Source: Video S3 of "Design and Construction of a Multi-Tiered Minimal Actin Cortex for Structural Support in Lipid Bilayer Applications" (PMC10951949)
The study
The authors attach pre-polymerized, biotinylated, phalloidin-stabilized rabbit skeletal actin filaments to biotinylated lipid bilayers on glass through avidin-family linkers. They test how linker charge and salt affect filament deposition. This is a cell-free system.

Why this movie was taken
It images the sample without added salt (0 mM KCl), at pH 7.5; the text implies a streptavidin linker but does not state it for this movie. Red is fluorescence from rhodamine-labeled actin. The illumination changes from TIRF, which excites only a thin region (about 500 nm) above the glass, to widefield, which reaches deeper into the solution; a label names the mode. It is a single panel. The overlaid drawing (objective, surface plate, yellow filaments) is a schematic, not data; its "20 um" bracket is not explained in the text. Scale bar 10 µm. Frame interval and duration are not given.

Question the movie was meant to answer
Without salt, where are the actin filaments relative to the bilayer surface, and what do they look like in each illumination mode?

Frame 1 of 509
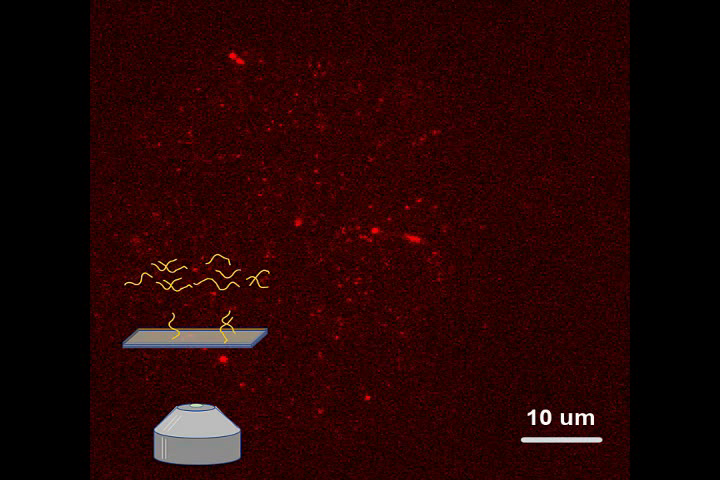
This cell-free system couples actin filaments to a lipid bilayer on glass. The filaments are polymerized beforehand and locked by phalloidin, so they should neither treadmill nor disassemble appreciably. Any change in where they sit should therefore reflect diffusion, thermal bending and binding. Biotin on the filaments and on lipids can be bridged by an avidin-family protein, probably streptavidin here. That bond is very strong but short-ranged, so a filament must first come within nanometres of the linker. Actin, with an isoelectric point near 4.8, is strongly negative at pH 7.5. The study gives its streptavidin an isoelectric point near 5, so that linker would be negative too, although other work treats streptavidin as nearly neutral at this pH [PMC9316181]. With no added KCl, few ions screen these charges, so repulsion from the linker-coated surface could keep filaments from docking. Comparing a thin layer above the glass with the deeper solution tests whether they are absent or merely held away.

At the start, very little actin is resolved as filaments. Rhodamine-actin appears as scattered faint puncta, a few brighter spots and one or two short rods about 2 µm long, with no continuous filament layer. The puncta could be short fragments, small aggregates, or points where longer filaments touch down. No mode label is shown yet, but this sparse, low-background view fits TIRF and a nearly bare bilayer. A single frame cannot show which actin is bound.

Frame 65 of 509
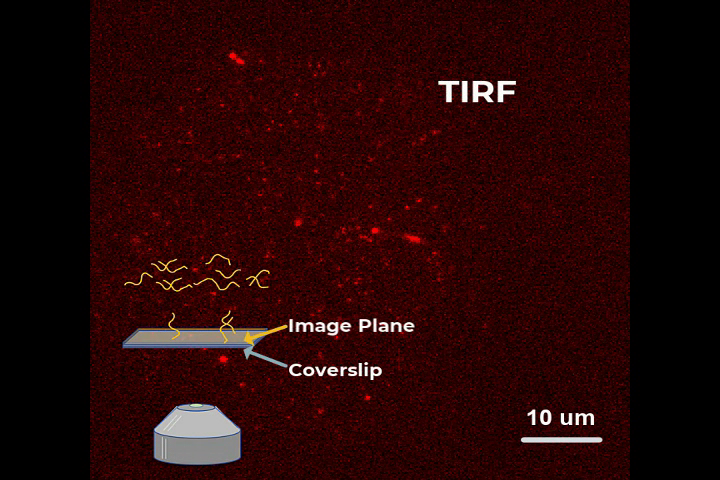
The actin near the bilayer did not visibly change. The label now confirms TIRF with the image plane at the coverslip surface, so the earlier guess holds: within roughly 500 nm of the glass there are only scattered rhodamine-actin puncta and a couple of short rods, and no filament layer.

Every bright punctum and rod keeps its place and shape. That would fit actin tethered through biotin or stuck nonspecifically, since a free micron-long filament in water would diffuse and turn visibly within seconds. But even the faintest specks look unchanged, so this may be one still image held while the labels appear, and I would not take it as proof of binding.

The sparse signal says that few filaments reach the surface, which is what unscreened charge repulsion would produce. It does not yet separate that from too little actin in the chamber or filaments lost in rinsing; the deeper solution must be seen to decide.

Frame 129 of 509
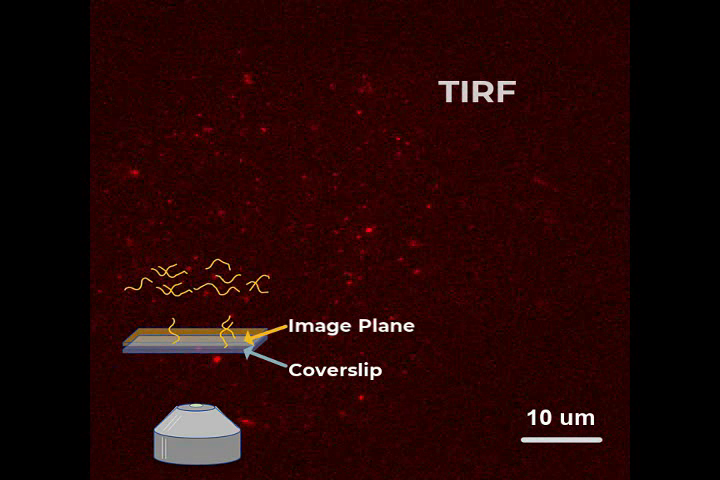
Actin near the bilayer shows fixed points and filaments that keep returning to the same places. At least fifteen puncta persist and shift together by about 0.75 µm, as stage drift would move them; they are probably tethered through biotin or stuck nonspecifically. The rods, about 2–4 µm long, come and go within a few frames, yet many reappear at the same sites. The bright central rod vanishes and returns several times about 5 µm from the brightest fixed punctum. A faint arc joins the two in one or two frames, and the punctum itself sometimes stretches into a short rod pointing that way. A filament held at one point and swinging its free part through the evanescent layer would look like this, although a slowly moving free filament lingering nearby could too.

The earlier stillness was a held image, which ends around frame 80.

Point attachment without a filament lying down along its length fits unscreened repulsion, though sparse accessible biotin or linker could also prevent full capture. The final dimming coincides with the image plane starting to lift in the schematic, so it need not mean unbinding.

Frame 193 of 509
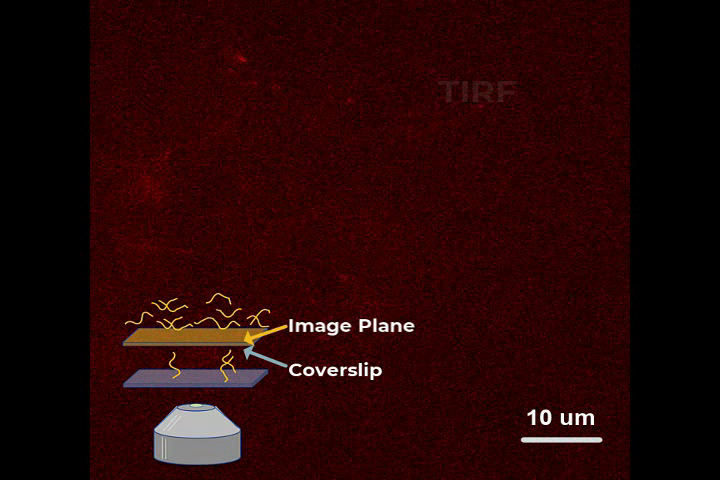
The actin at the bilayer drops out of focus as the image plane rises, and nothing here shows it detaching. The anchored puncta hold their positions at first, then nearly all fade together across the field. Independent unbinding would remove them one by one, so this supports my earlier reading of the dimming.

What remains is hazy actin. One diffuse patch stays in nearly the same area while it broadens, probably a slow-moving filament cluster or surface-bound actin blurred by defocus. Faint streaks nearby and across the field appear and fade within a few sampled frames, as expected for filaments turning and drifting in depth. Late on, a compact spot about 1 µm across comes into view, perhaps a short filament or aggregate above the bilayer.

The near-empty view does not establish an actin-free gap. If excitation is still mostly evanescent, filaments higher up would stay dark even in focus. The fading TIRF label suggests the mode is about to change, and widefield will be the real test.

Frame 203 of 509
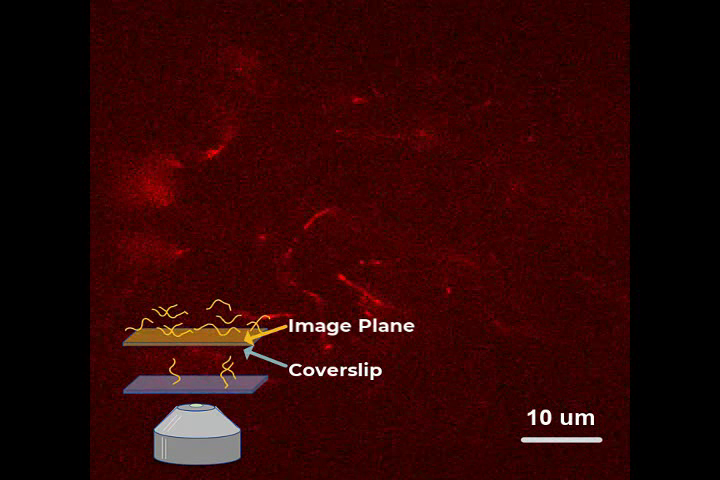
Actin filaments lie above the bilayer in numbers that the TIRF view hid. As the TIRF label disappears, several filaments gain brightness gradually and together, close to where faint traces of them could already be seen. That points to a change in excitation or focus revealing filaments already present, not to sudden arrival or assembly. No widefield label has appeared yet, but deeper excitation is the likely cause. My caution about an actin-free gap was justified.

The clearest filaments are about 4–7 µm long and straight or gently curved, as expected because phalloidin-stabilized actin stays fairly stiff over such lengths. One arc is sharp along part of its length and dim or broken elsewhere, probably because it tilts or bends through the focal plane, as an undocked filament could. Meanwhile the compact spot blurs, and the persistent patch brightens but stays diffuse, so it is probably an out-of-focus cluster.

This weakens the too-little-actin explanation and favours exclusion from the surface, though it does not show that charge is the cause.

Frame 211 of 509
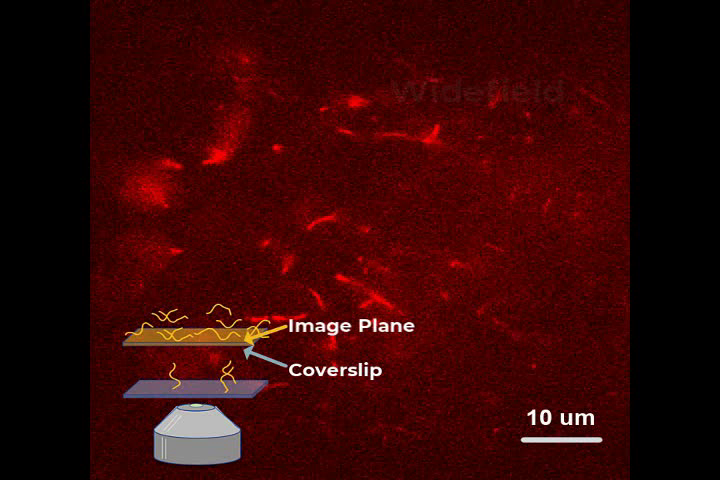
Actin filaments floating above the bilayer are now being lit in greater depth, and the emerging widefield label supports my reading that deeper excitation revealed them. Filaments already visible brighten together, more short rods and spots appear across the field, and the background haze rises, as expected when out-of-focus rhodamine-actin is also excited. Phalloidin-locked filaments would not assemble this way.

The filaments also move like undocked polymers. The curved one near the centre swings steeper, then shallower, and its visible length changes, while staying in roughly the same place. The pieces below it change shape independently, so the broken arc I described as one filament may be several.

A short rod now crosses or touches the clearest straight filament, and another filament has a forked end. With no branching protein described, these are probably overlaps in projection, although stray linker could join biotinylated filaments. The large patches brighten but stay diffuse, still consistent with out-of-focus clusters.

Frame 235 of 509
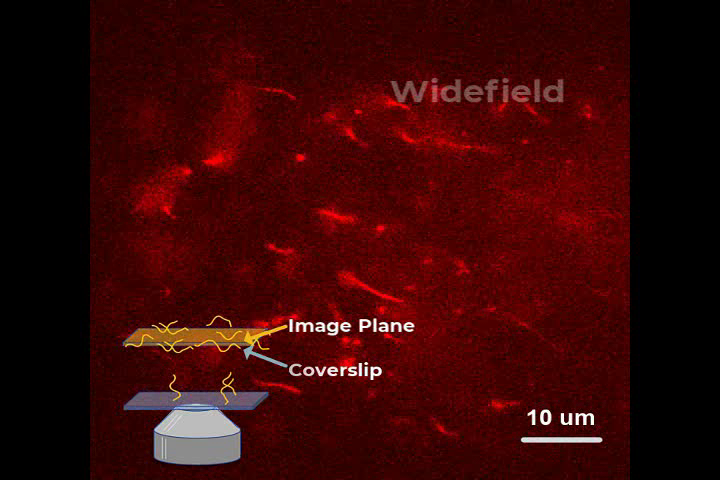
The actin filaments in solution behave as separate, freely turning polymers rather than a bound or branched layer. The short filament near the centre turns progressively through tens of degrees, passing through horizontal to the opposite tilt. Its sharpness varies as it turns, as expected if it also tips through the focal plane.

The forked filament separates into a nearly straight filament and a compact piece that moves away from it. The rod crossing the longest central filament also disappears, leaving a single gently curved filament. Both are better explained by overlap in depth than by branching or stable linker crosslinks.

Motion is not purely random: the compact spot advances about 3 µm in a nearly constant direction, and the turning filament and a nearby spot shift roughly 2 µm the same way. The central long filament and one bright cluster move much less, so uniform stage drift does not fit; weak, uneven flow probably adds to thermal motion. Phalloidin stabilizes these filaments without holding them in place, and most of those in view appear undocked.

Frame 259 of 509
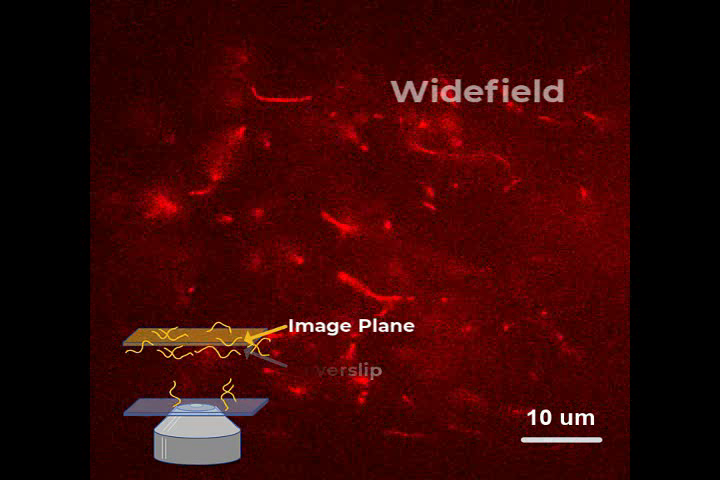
Undocked actin filaments keep bending, turning and tipping in the solution above the bilayer, and none visibly settles into a layer. Near the upper edge, one nearly straight filament becomes a faint S-shaped curve over 10 µm long. Such gentle bending is expected of long phalloidin-actin under thermal forces, with weak flow possibly contributing. A short central rod shrinks to a spot, reappears as a rod and ends as a spot again, probably tipping end-on to the image plane.

The short, turning central filament passes through a three-armed shape before looking like a single tilted rod, again favouring transient overlap over branching. The longest central filament differs: its thick, bright end stays put while the thinner end bends, which overlap, a small bundle or tethering at that end could explain. From about frame 254 its thinner end also gains a side arm about 2 µm long, close to where a rod crossed it earlier. A phalloidin-locked filament cannot sprout an arm, so this is probably a second filament swinging into focus, but the fork is still there at the end, so a loose contact cannot be excluded.

One large diffuse patch sharpens into a curved streak, so my "cluster" may include a long filament previously out of focus. The schematic coverslip drops relative to the image plane, so refocusing may contribute.

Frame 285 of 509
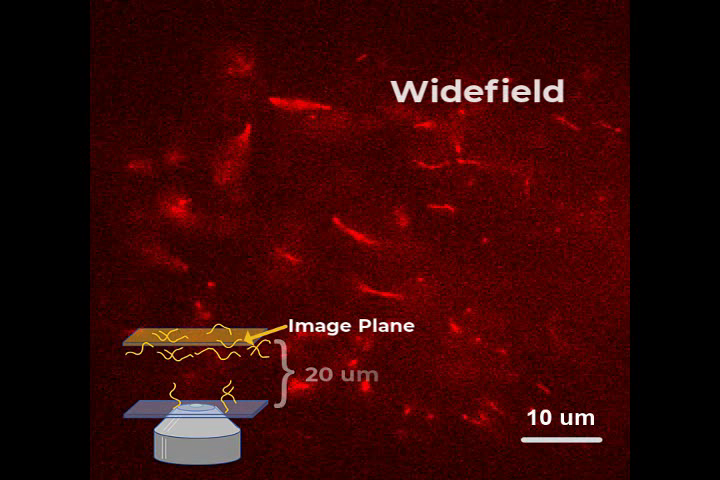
The actin here is probably dispersed in bulk solution. If the new 20 µm bracket marks the image plane's height, these filaments lie far above the TIRF layer, and filaments about 4–10 µm long could not reach down to the bilayer. Charge repulsion in low-salt buffer acts over nanometres to tens of nanometres, so it could block docking but not hold actin this high; diffusion and weak flow suffice.

The filaments still bend and tip. The central one hooks downward, then straightens, while the upper one loses its bent end and passes through a wedge shape. The persistent streak stays sharp at one end as its other end fans out, probably a filament spanning several focal depths and flexing during exposure. Several filaments also shift about 1.5–2.5 µm the same way, others less, consistent with uneven flow.

The longest central filament's thick end blurs and moves about 2 µm, which weakens my tethering suggestion. The crossing above it also rearranges, again favouring overlap.

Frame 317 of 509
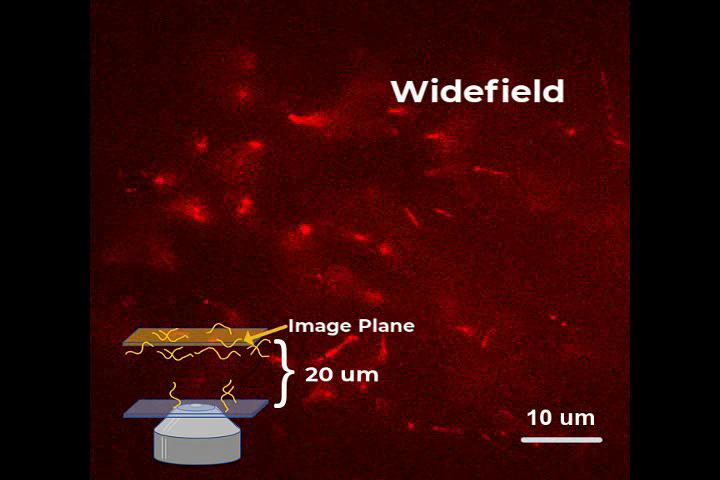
The actin filaments exchange in and out of the focal plane one by one, as a suspension in bulk solution should. The central filament briefly looks double-stranded, curves over, and is reduced to a short segment and a spot. The filament below it blurs into haze, while a compact spot beside it becomes bright and thin, sharp rods appear nearby. A refocus of the whole plane would blur or sharpen them together, so tipping and drifting in depth are more likely. The doubling probably means two filaments overlapping, though a loose bundle is possible.

The upper filament keeps its leading tip sharp while its other end waves and fades, so it probably tilts out of focus. The fan-shaped streak loses its haze, leaving a bright spot at each end. This could be one filament arched out of focus, but my single-filament reading is now less secure.

Several filaments also shift about 2–3 µm in a similar direction, consistent with weak flow. None visibly docks, but this plane, apparently about 20 µm up, cannot report on bilayer binding.

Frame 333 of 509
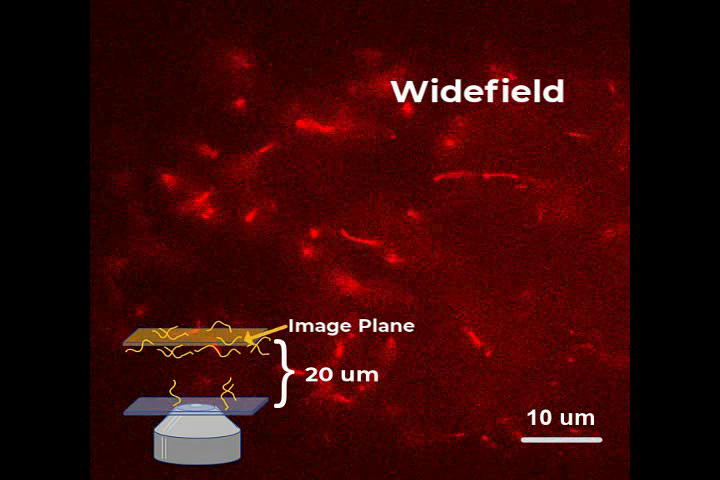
Undocked actin filaments are still tumbling in bulk solution, and several now swing into the focal plane. The short central segment lengthens into a thin, curved filament about 5 µm long. Faint pieces to its right join into a gently bent line about 10 µm long. Phalloidin-locked filaments are unlikely to grow like this, so existing lengths are more likely levelling into focus. The longer line keeps a bright junction midway, so it could be one filament or two overlapping end to end.

Meanwhile, one of the sharp rods shrinks to a spot, as expected if it tips on end. A faint arc briefly links the central filament to the two spots beside it, then disappears. That could be one filament arched out of focus or a chance overlap, and the dark gap left behind argues against a lasting crosslink.

The schematic coverslip edges slightly toward the image plane, so a small focus shift may help several filaments sharpen together, but it does not explain the rod's opposite change. Still, nothing here reports on binding at the bilayer.

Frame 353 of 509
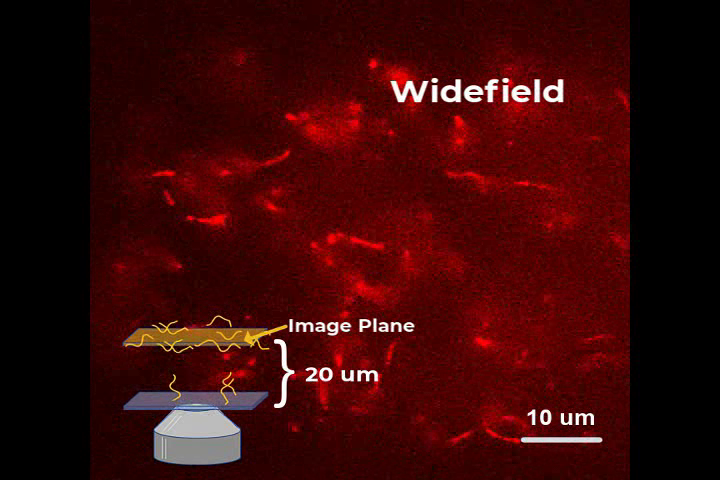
The actin filaments go on tumbling and bending in solution, and their changing contacts still look more like overlap than a network. The long, gently bent line stays continuous for most of the interval while drifting along its length, then opens a hazy gap near the middle. Either two filaments are sliding apart or one filament's middle has dipped out of focus, so its identity remains unsettled.

Near the centre, one of the two spots closes the dark gap and meets the filament's end. That weakens my argument against a link, since the gap can come and go with focus, but one late contact does not show crosslinking.

A blurred cluster to the left resolves into several short rods, then a line with a hooked end that becomes wedge-shaped. These pieces stay close together, so they may be a loose bundle or entangled filaments.

Curved filaments also sharpen near the lower edge, while the hazy streak above broadens between compact spots. The schematic coverslip edges slightly upward, but refocusing alone would not explain these opposite changes.

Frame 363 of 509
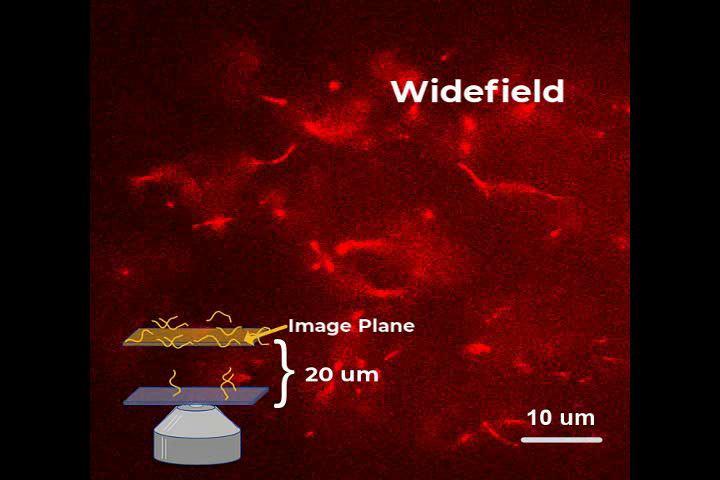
The actin filaments keep flexing independently in solution, and the long, gently bent line now looks more like two filaments overlapping than one. Its middle gap closes, then the left half swings steeply while the right half barely turns, leaving a kink with a short stub projecting past the junction. Actin's persistence length is roughly 10 µm or more, so a single intact filament should rarely bend so sharply over less than a micron. Stray linker could still join the two, since they have not yet separated.

Near the centre, the two spots become a rod and a spot, then a small X beside the filament with a dark gap between them. The late contact I noted was therefore not lasting, although the pieces in the X may themselves be overlapping or stuck together.

A curved segment sharpens below while haze strengthens to its right, perhaps a filament arching through several depths. The schematic coverslip rises slightly, so refocusing may contribute, but it cannot produce these separate rotations.

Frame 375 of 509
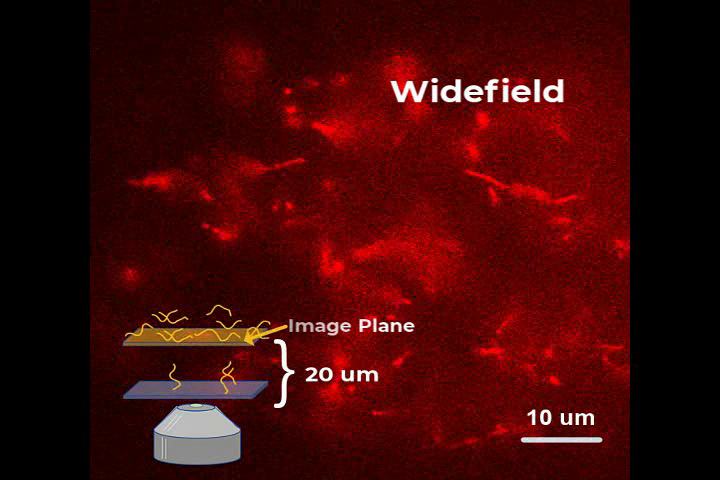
The actin filaments keep rotating and bending independently while moving through the focal plane, and none settles into an ordered arrangement. The long line on the right levels out as its stub lengthens into a side arm, giving a Y about 10 µm long. Later its right half blurs and curls upward at the tip while the arm shortens. An intact filament cannot sprout an arm, and no branching protein is described, so this strengthens my reading of two or more filaments overlapping. The junction persists through these rotations, however, so entanglement or stray linker is still possible.

Near the centre, the X becomes a slanted line that briefly runs toward the curved segment below, then compacts into a V. These pieces stay together while changing angle, so they may be loosely stuck. The neighbouring filament dissolves into broad haze, probably by tipping or drifting out of focus.

The schematic coverslip rises again, so defocus may contribute, but other filaments stay sharp.

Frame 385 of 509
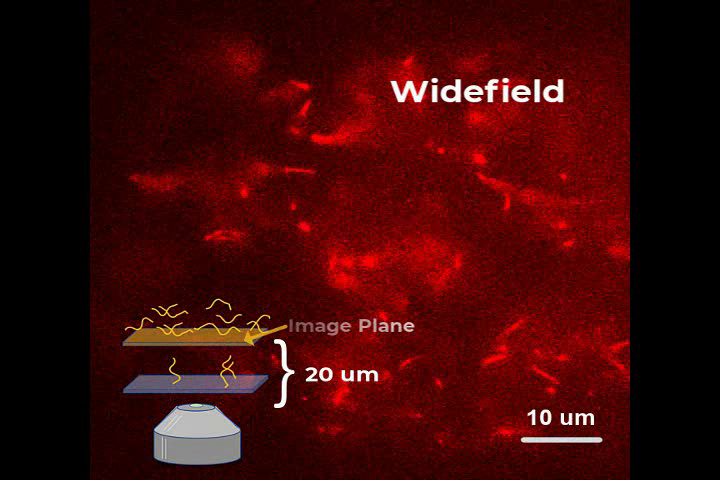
The actin filaments are still turning and tipping separately in solution, so the plane still samples a suspension rather than a docked layer. The filament fanning out near the top keeps its sharp left tip while the adjoining part swings from sloping down to curving up. More of it sharpens, as expected if the filament tips toward the image plane. Just left of it, a compact spot opens into a short rod.

The Y-shaped pair moves about 1.5 µm to the right as a unit. Its arm first lines up with the left half, then hangs down as a hook with a dim gap at the junction. That fits either a slipping overlap or a contact dipping out of focus; shared flow could carry unlinked filaments together.

Near the centre, the V breaks into several spots, and a short bright segment appears at the far edge of the haze, about 16 µm away. This could be one long arched filament or, more cautiously, several crossing the plane.

The schematic coverslip rises further, so refocusing may contribute.

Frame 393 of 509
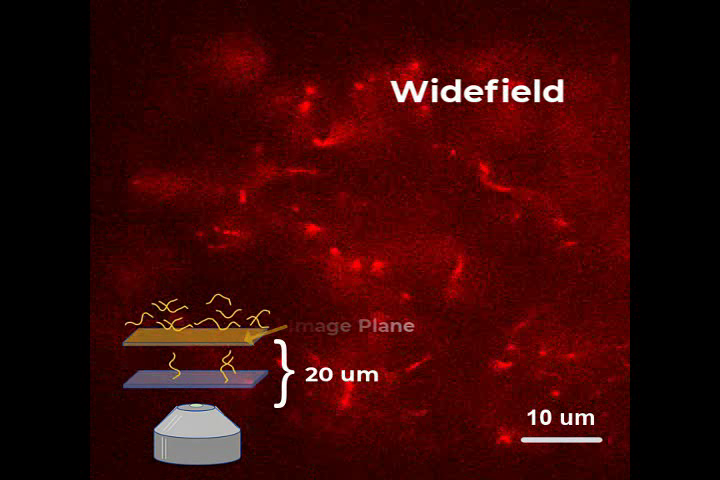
The actin filaments keep tipping and sliding past one another in solution, and the Y-shaped group now loosens. Its hanging arm shortens, then fades to a faint spot separated from the main line. Meanwhile the bright spot above the line's left end elongates and meets it, making a curved, L-shaped path about 5 µm long. Swapping one apparent partner for another favours overlap over a permanent crosslink, although the arm could still be attached through an out-of-focus portion.

Near the centre, a tilted rod shrinks to a spot beside two others, while the segment at the far edge opens into a curved rod about 3–4 µm long. The haze between them thins, so several separate filaments now seem likelier than one long arch. General dimming and the schematic coverslip's slight rise suggest that illumination or focus contributes, but neither explains opposite changes: rods near the lower right shorten to spots as another lengthens nearby.

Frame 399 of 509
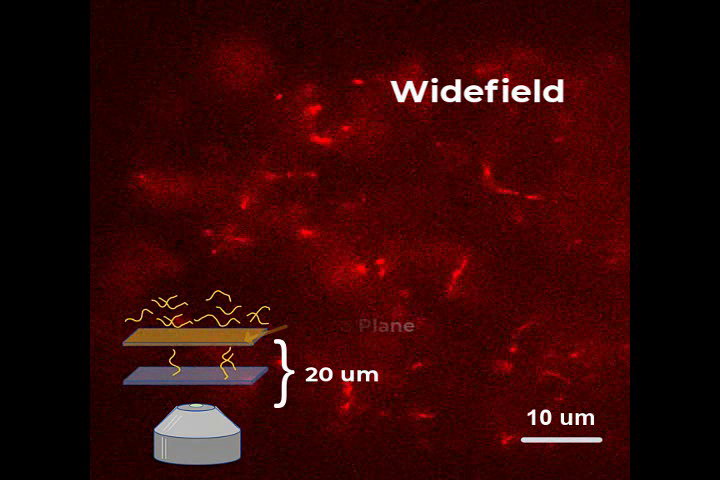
The undocked actin filaments keep tipping through the focal plane, and the L-shaped path on the right shows how unreliable an apparent join is. Its upper arm shrinks to a spot separated from the line by a dim gap, then lengthens and meets it again. Meanwhile the lower arm extends from about 4 to 7 µm as a bright distal piece comes into line. Phalloidin-locked actin should not break, rejoin or grow like this, so either two filaments overlap or one bent filament dips out of focus at the corner. My partner-swapping argument is therefore weaker.

To the upper left, the fan loses its haze and leaves a short rod and a separate spot. Near the centre, one spot splits into a close pair as another fades, while the neighbouring curved rod straightens to about 4–5 µm.

The haze dims overall, so illumination, bleaching or focus may contribute. As the schematic coverslip creeps upward, there is still no sign of a filament layer.

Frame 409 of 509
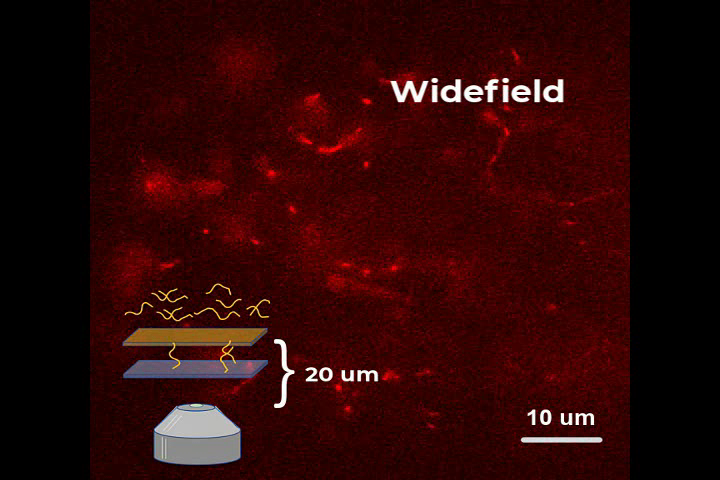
The undocked actin keeps flexing through the focal plane, and the L-shaped path on the right now looks more like one long filament than two crossing ones. Its sharp corner relaxes into a smooth curve as the upper arm extends into view, and by the end a faint, wavy line can be followed for 20 µm or more. The persistence length of phalloidin-stabilized actin is about 17 µm, against about 9 µm without phalloidin [PMC11786770], so a polymer this long should bend visibly. My earlier kink argument for overlap was therefore too strong, because a bend in depth can look sharp in projection, although end-to-end overlap remains possible.

To the upper left, a short rod lengthens into a shallow arc as a separate piece sharpens beside it; the rod above swings, then blurs. Near the centre, the straight rod becomes briefly three-armed and fades to haze, probably by tilting or overlapping. The schematic coverslip rises again, so refocusing may contribute, but these opposite changes still indicate independent motion.

